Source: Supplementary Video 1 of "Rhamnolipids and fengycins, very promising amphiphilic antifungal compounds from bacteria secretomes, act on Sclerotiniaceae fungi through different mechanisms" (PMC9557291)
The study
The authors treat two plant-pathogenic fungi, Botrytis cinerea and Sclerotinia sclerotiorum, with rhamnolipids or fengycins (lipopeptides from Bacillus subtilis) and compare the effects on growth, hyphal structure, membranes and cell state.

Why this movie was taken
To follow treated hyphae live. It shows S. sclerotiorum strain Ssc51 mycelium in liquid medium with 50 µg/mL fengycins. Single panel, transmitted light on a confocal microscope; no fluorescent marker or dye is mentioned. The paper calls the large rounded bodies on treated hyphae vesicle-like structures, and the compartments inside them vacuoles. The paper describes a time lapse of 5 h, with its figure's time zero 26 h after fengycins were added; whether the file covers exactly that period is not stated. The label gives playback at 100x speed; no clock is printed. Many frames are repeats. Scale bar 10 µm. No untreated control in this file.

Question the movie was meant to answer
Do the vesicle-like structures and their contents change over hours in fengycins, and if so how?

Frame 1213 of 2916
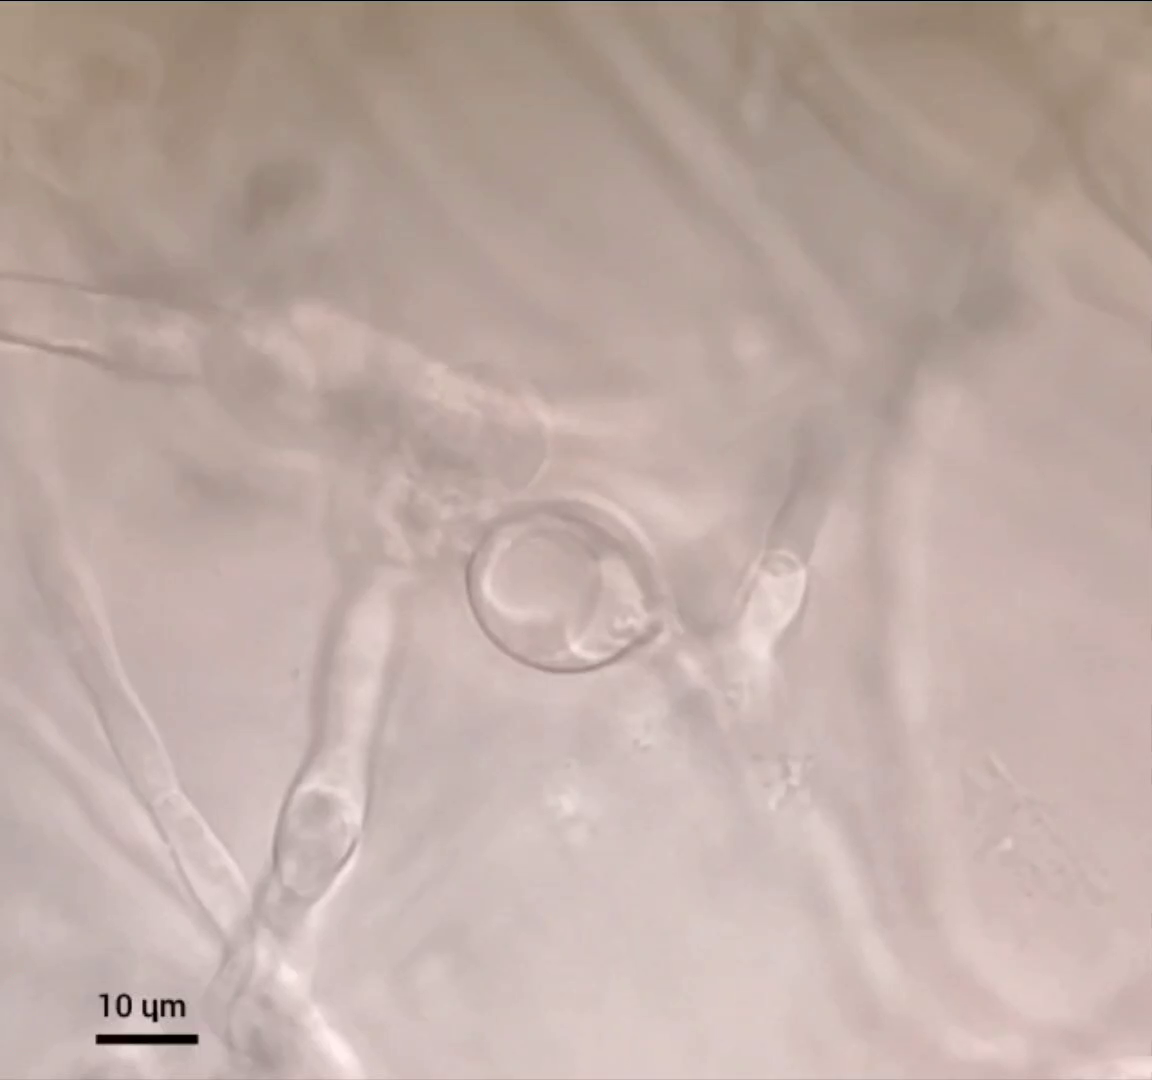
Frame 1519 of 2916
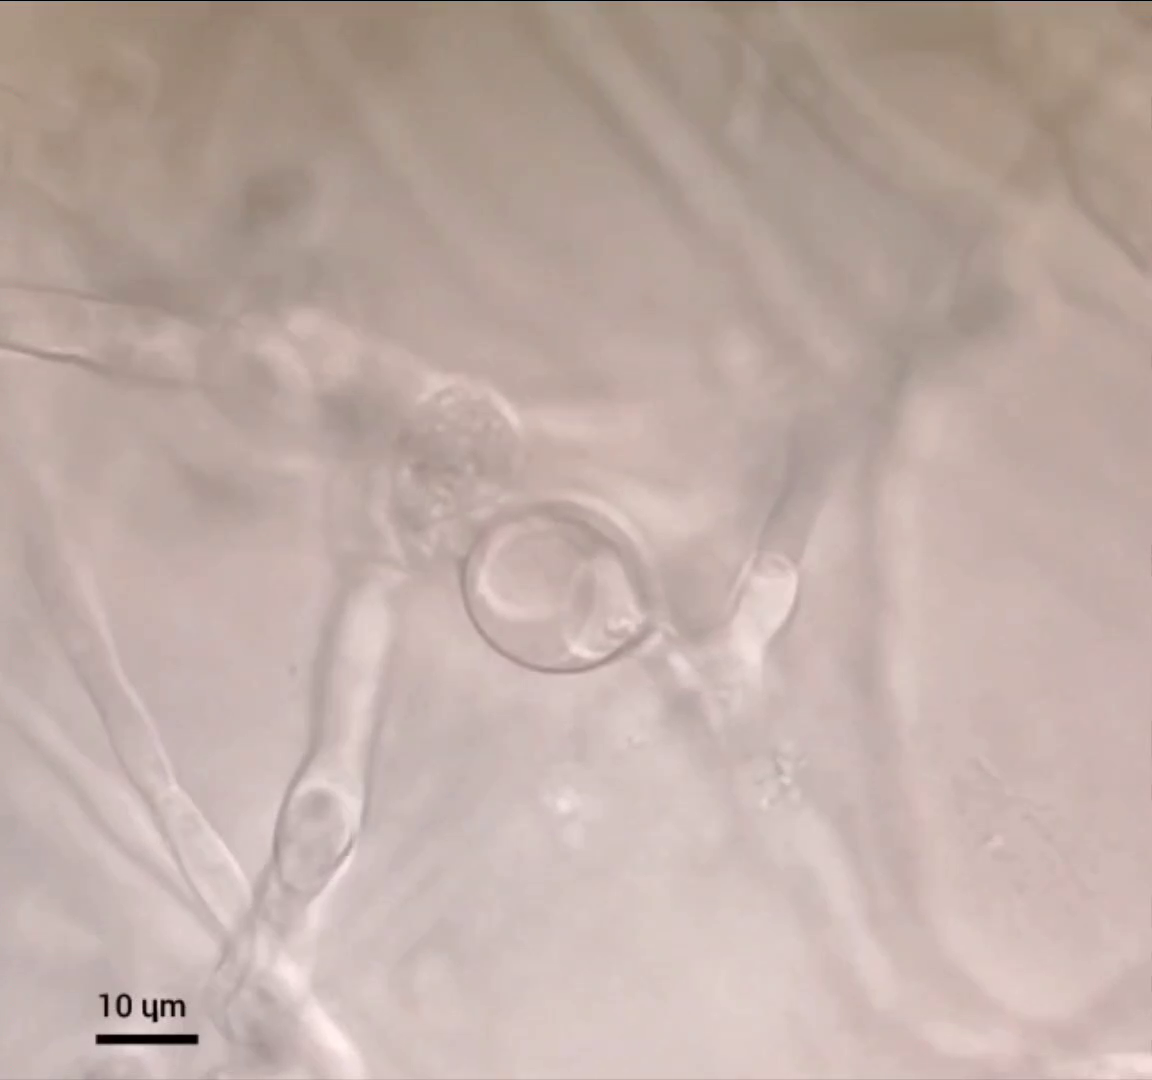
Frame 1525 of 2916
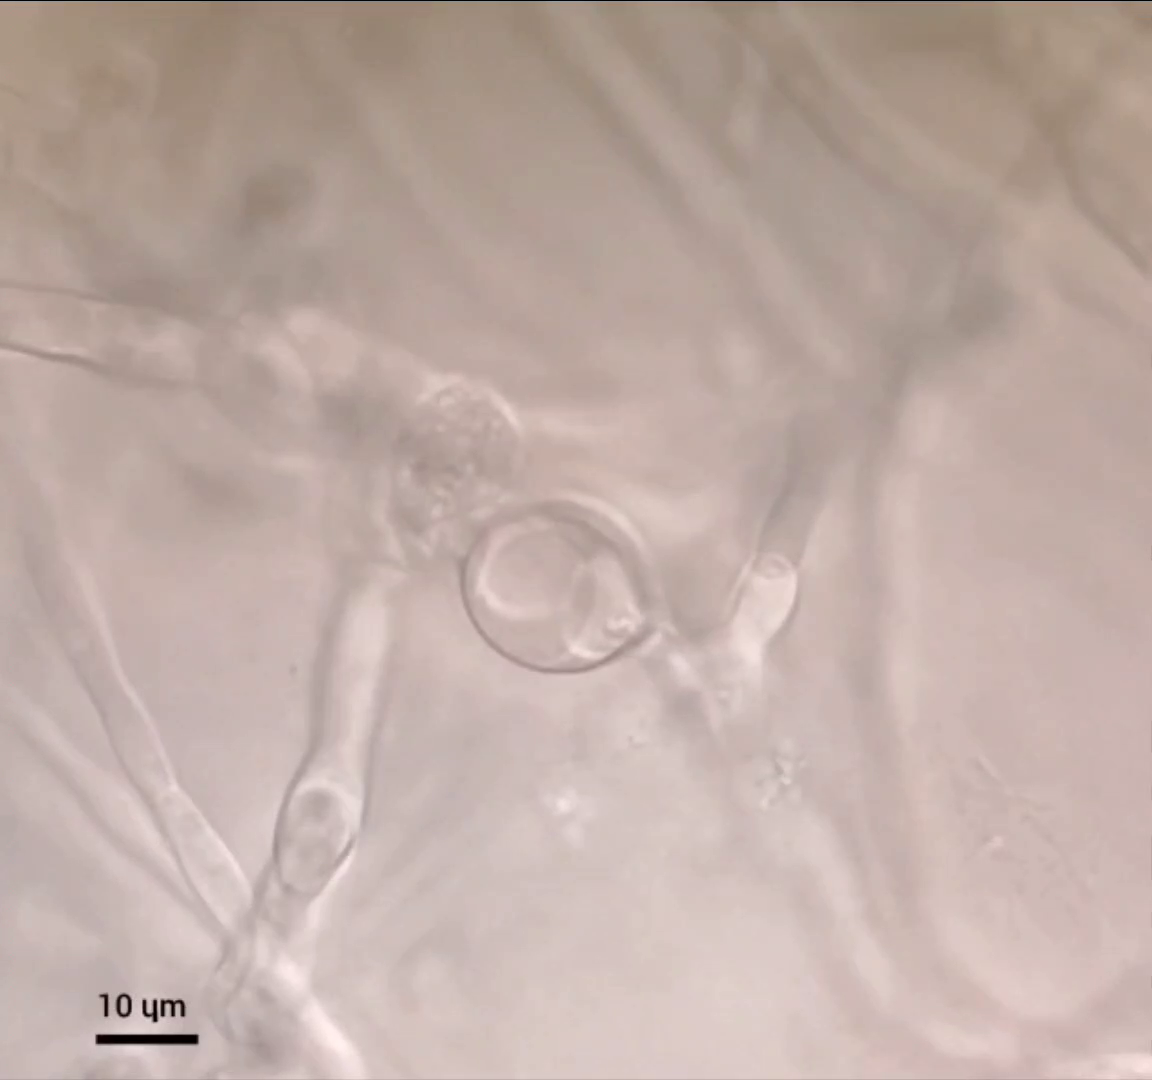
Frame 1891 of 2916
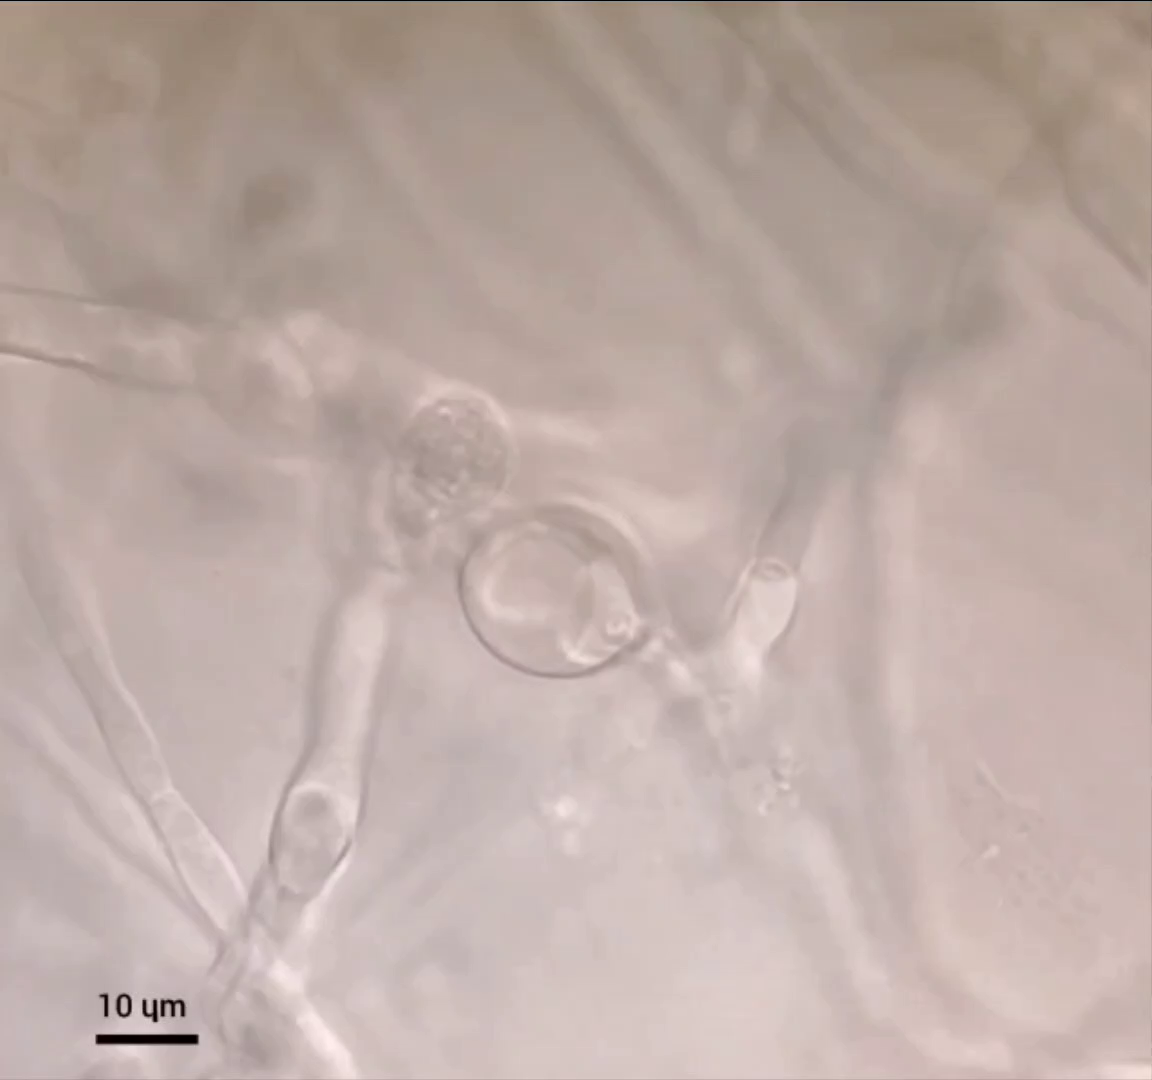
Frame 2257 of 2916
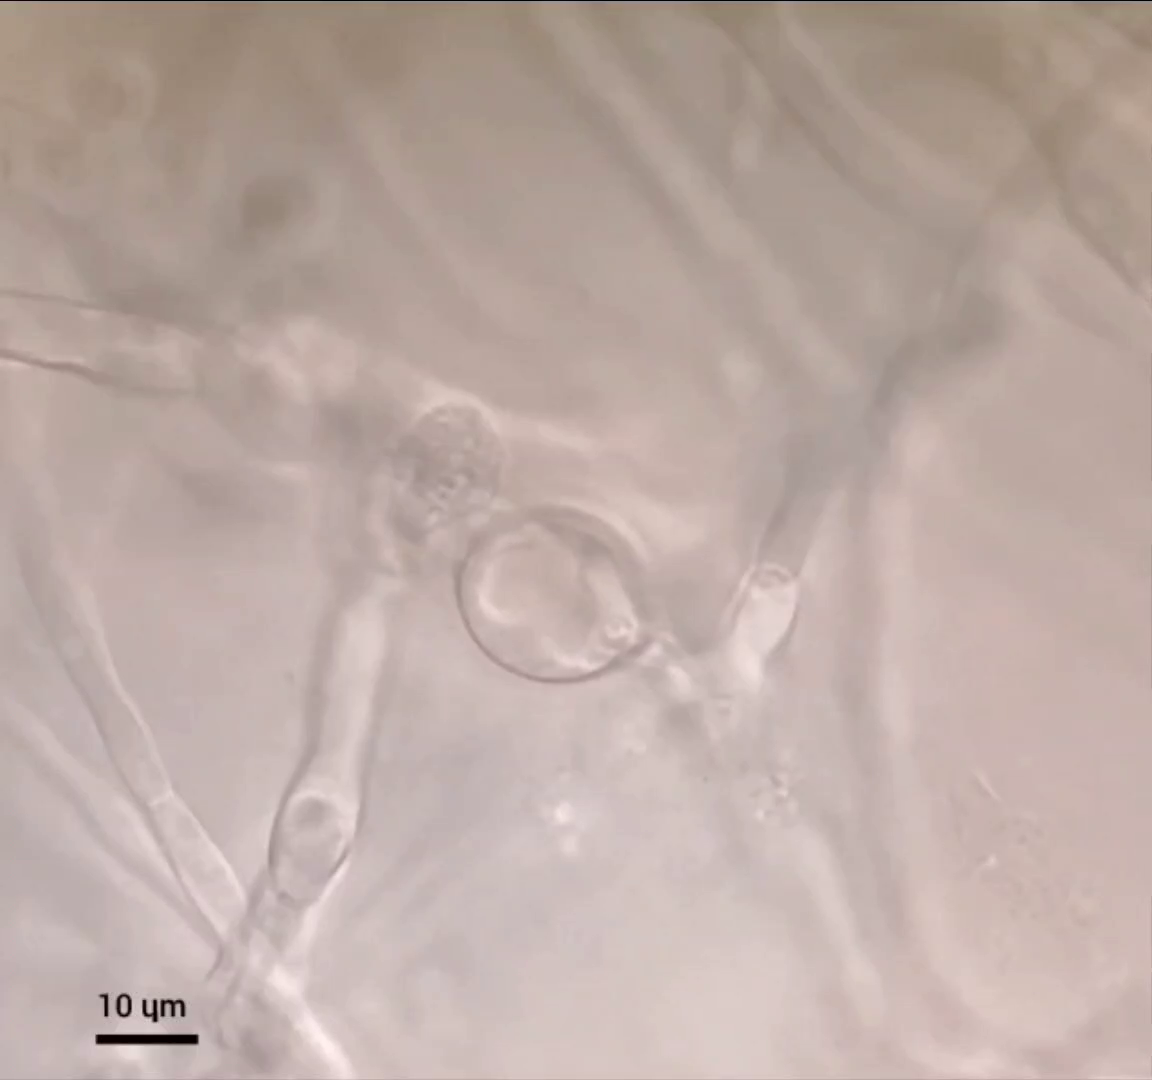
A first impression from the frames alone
Abrupt burst expels the contents as one coherent mass, which contracts and does not disperse or swell. Seen: the granular body, about 13 µm across, shows no clear widening for more than 1100 frames. It is then replaced within a few frames by a collapsed remnant and a pale, thin-edged mass of about 14 µm, close to the size of the original body. The mass becomes finely granular and shrinks to about 10 µm, quickly at first and then slowly. Established: an intact protoplast in dilute medium usually takes up water and swells, and a free vacuole or sol-like cytoplasm would be expected to disperse. Inference: the content probably herniated nearly whole through a wall breach. It then behaved like a gelling or coagulating cytoplasm, or a permeabilised protoplast losing water and solutes. Going from 14 to 10 µm in diameter would be a loss of more than half the volume if the mass is spherical. The delayed, sudden failure after long stability also suggests wall fatigue or slow weakening, not an immediate lytic effect.

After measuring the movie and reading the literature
Burst fungal swelling leaves a clump that shrinks
In one fengycin-treated Sclerotinia hypha, one swollen body burst within five video frames and left beside it a granular clump that stayed together and slowly contracted over the next thousand frames.

What decides the mechanism could not be tested: there is no membrane dye, z-stack, osmotic test or untreated control, and only one expelled mass in one movie. A second body in the same file collapses without a visible expelled ball, so the count is 1 of 2.

The burst is real. A swollen granular body is intact at frame 1166 and gone at 1171, the next decoded frame, leaving a crumpled remnant and a pale, thin-edged mass; the background moves by less than a pixel. The paper's stills show the same event.

The slow contraction is also real in the image plane. Texture inside the mass shrinks to 0.900 of its linear size over frames 1221-1506 and to 0.896 over 1531-2281. Core and outer part both contract, nine tracker settings agree, and the remnant, nearby hypha and neighbouring vesicle stay at 0.97-1.05. A synthetic test recovers imposed shrinkage with a slight overstatement. If depth shrank equally, nearly half the volume would be lost, but depth was not measured.

Three parts of the first reading weaken. The fast first retreat of the rim is not matched inside: the mass gives 0.983, its core 1.004 and the collapsed remnant 0.983, so early shrinkage is not shown. The 14-to-10 µm figure includes a rim step at the 1521 refocus, across which texture scale does not change (1.005). And the body may not have been stable before bursting: width rises from 12.2 to 12.9 µm, but the edge ring and drifting controls leave this only suggested. 'Wall fatigue' is therefore unsupported.

The mass does not visibly disperse, as the surrounding medium changes little in brightness, but dissolved contents would be invisible. Expelled cytoplasm that gels and loses fluid is the best reading, because an intact protoplast should swell in this dilute broth and dyes enter fengycin-treated structures in the paper's figures. A leaky membrane-bound protoplast fits nearly as well, and partial retraction is possible.

The source paper reports the burst as 'total leakage' and still points to the mass hours later, without describing contraction in the passages read. The nearest paper opened found that 4 of 12 caspofungin-lysed Aspergillus tips kept an extracellular cytosolic signal. What remains new is one measured slow contraction. A membrane dye with z-stacks through several bursts, with untreated controls, would settle it.

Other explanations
1) Membrane-bounded but leaky protoplast losing solutes and water (about 33%). For: smooth rim, rounding; PI- and annexin-positive granular bodies in Fig. 7, but those are Bc1. Against: nothing direct. Not separable from a gel here.
2) Retraction into the breach or rolling/sinking with little volume loss (about 14%). For: early retreat without interior contraction; possible elongation in depth. Against, for the later phase: core and outer part contract in both axes (0.82-0.93) while controls stay at 0.97-1.05.
3) Focus or registration artefact (about 3%). For: jumps at 1216 and 1521, which change the rim. Against: texture scale across the 1521 jump is 1.005, synthetic and neighbour controls behave, stills show the event.
4) Expelled clear vacuole: unlikely, the mass is granular.
5) 'Wall fatigue after long stability': not supported; one event, and stability itself is doubtful.

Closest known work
Nearest, opened: PMC12884456, Aspergillus fumigatus hyphal tips lysed by caspofungin; 4 of 12 lysing tips in one movie keep an extracellular cytosolic fluorescent signal. Same: expelled cytosol stays put after drug-induced lysis. Differs: tips, echinocandin, and no shrinkage in the passages read.
PMC9557291 (opened, source): same event, called leakage.
PMC3252328 (opened): Bryopsis protoplasm aggregates after wounding; alga, regenerates.
PMC9130778 (opened): fengycins on Alternaria, swollen sacs and 'protoplast shrinkage', static.
PMC6122000 (opened): fengycin on Magnaporthe, swelling and content leakage, static.
PMC12771376, PMC8262946, PMC13321839: opened, nothing matching in passages read. PMC8649806: abstract only.
Left as new: one measured slow in-plane contraction of the expelled mass.

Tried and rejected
Arc-only circle fits of the rim were unstable and discarded. One tracker crashed. My earlier reading of the 1176-1211 scale (0.982) as contraction is withdrawn: the remnant control gives the same value. My earlier statement that pre-burst widening is 'probable' is lowered to suggested. Frame differences carry 30-frame compression steps and were not used for small changes. Jumps at 261, 1046, 1216, 1521 and 2296 were not measured across except as a focus test. About 6 s per frame is an inference from the paper's 1 h 57 min; no time constants are given.

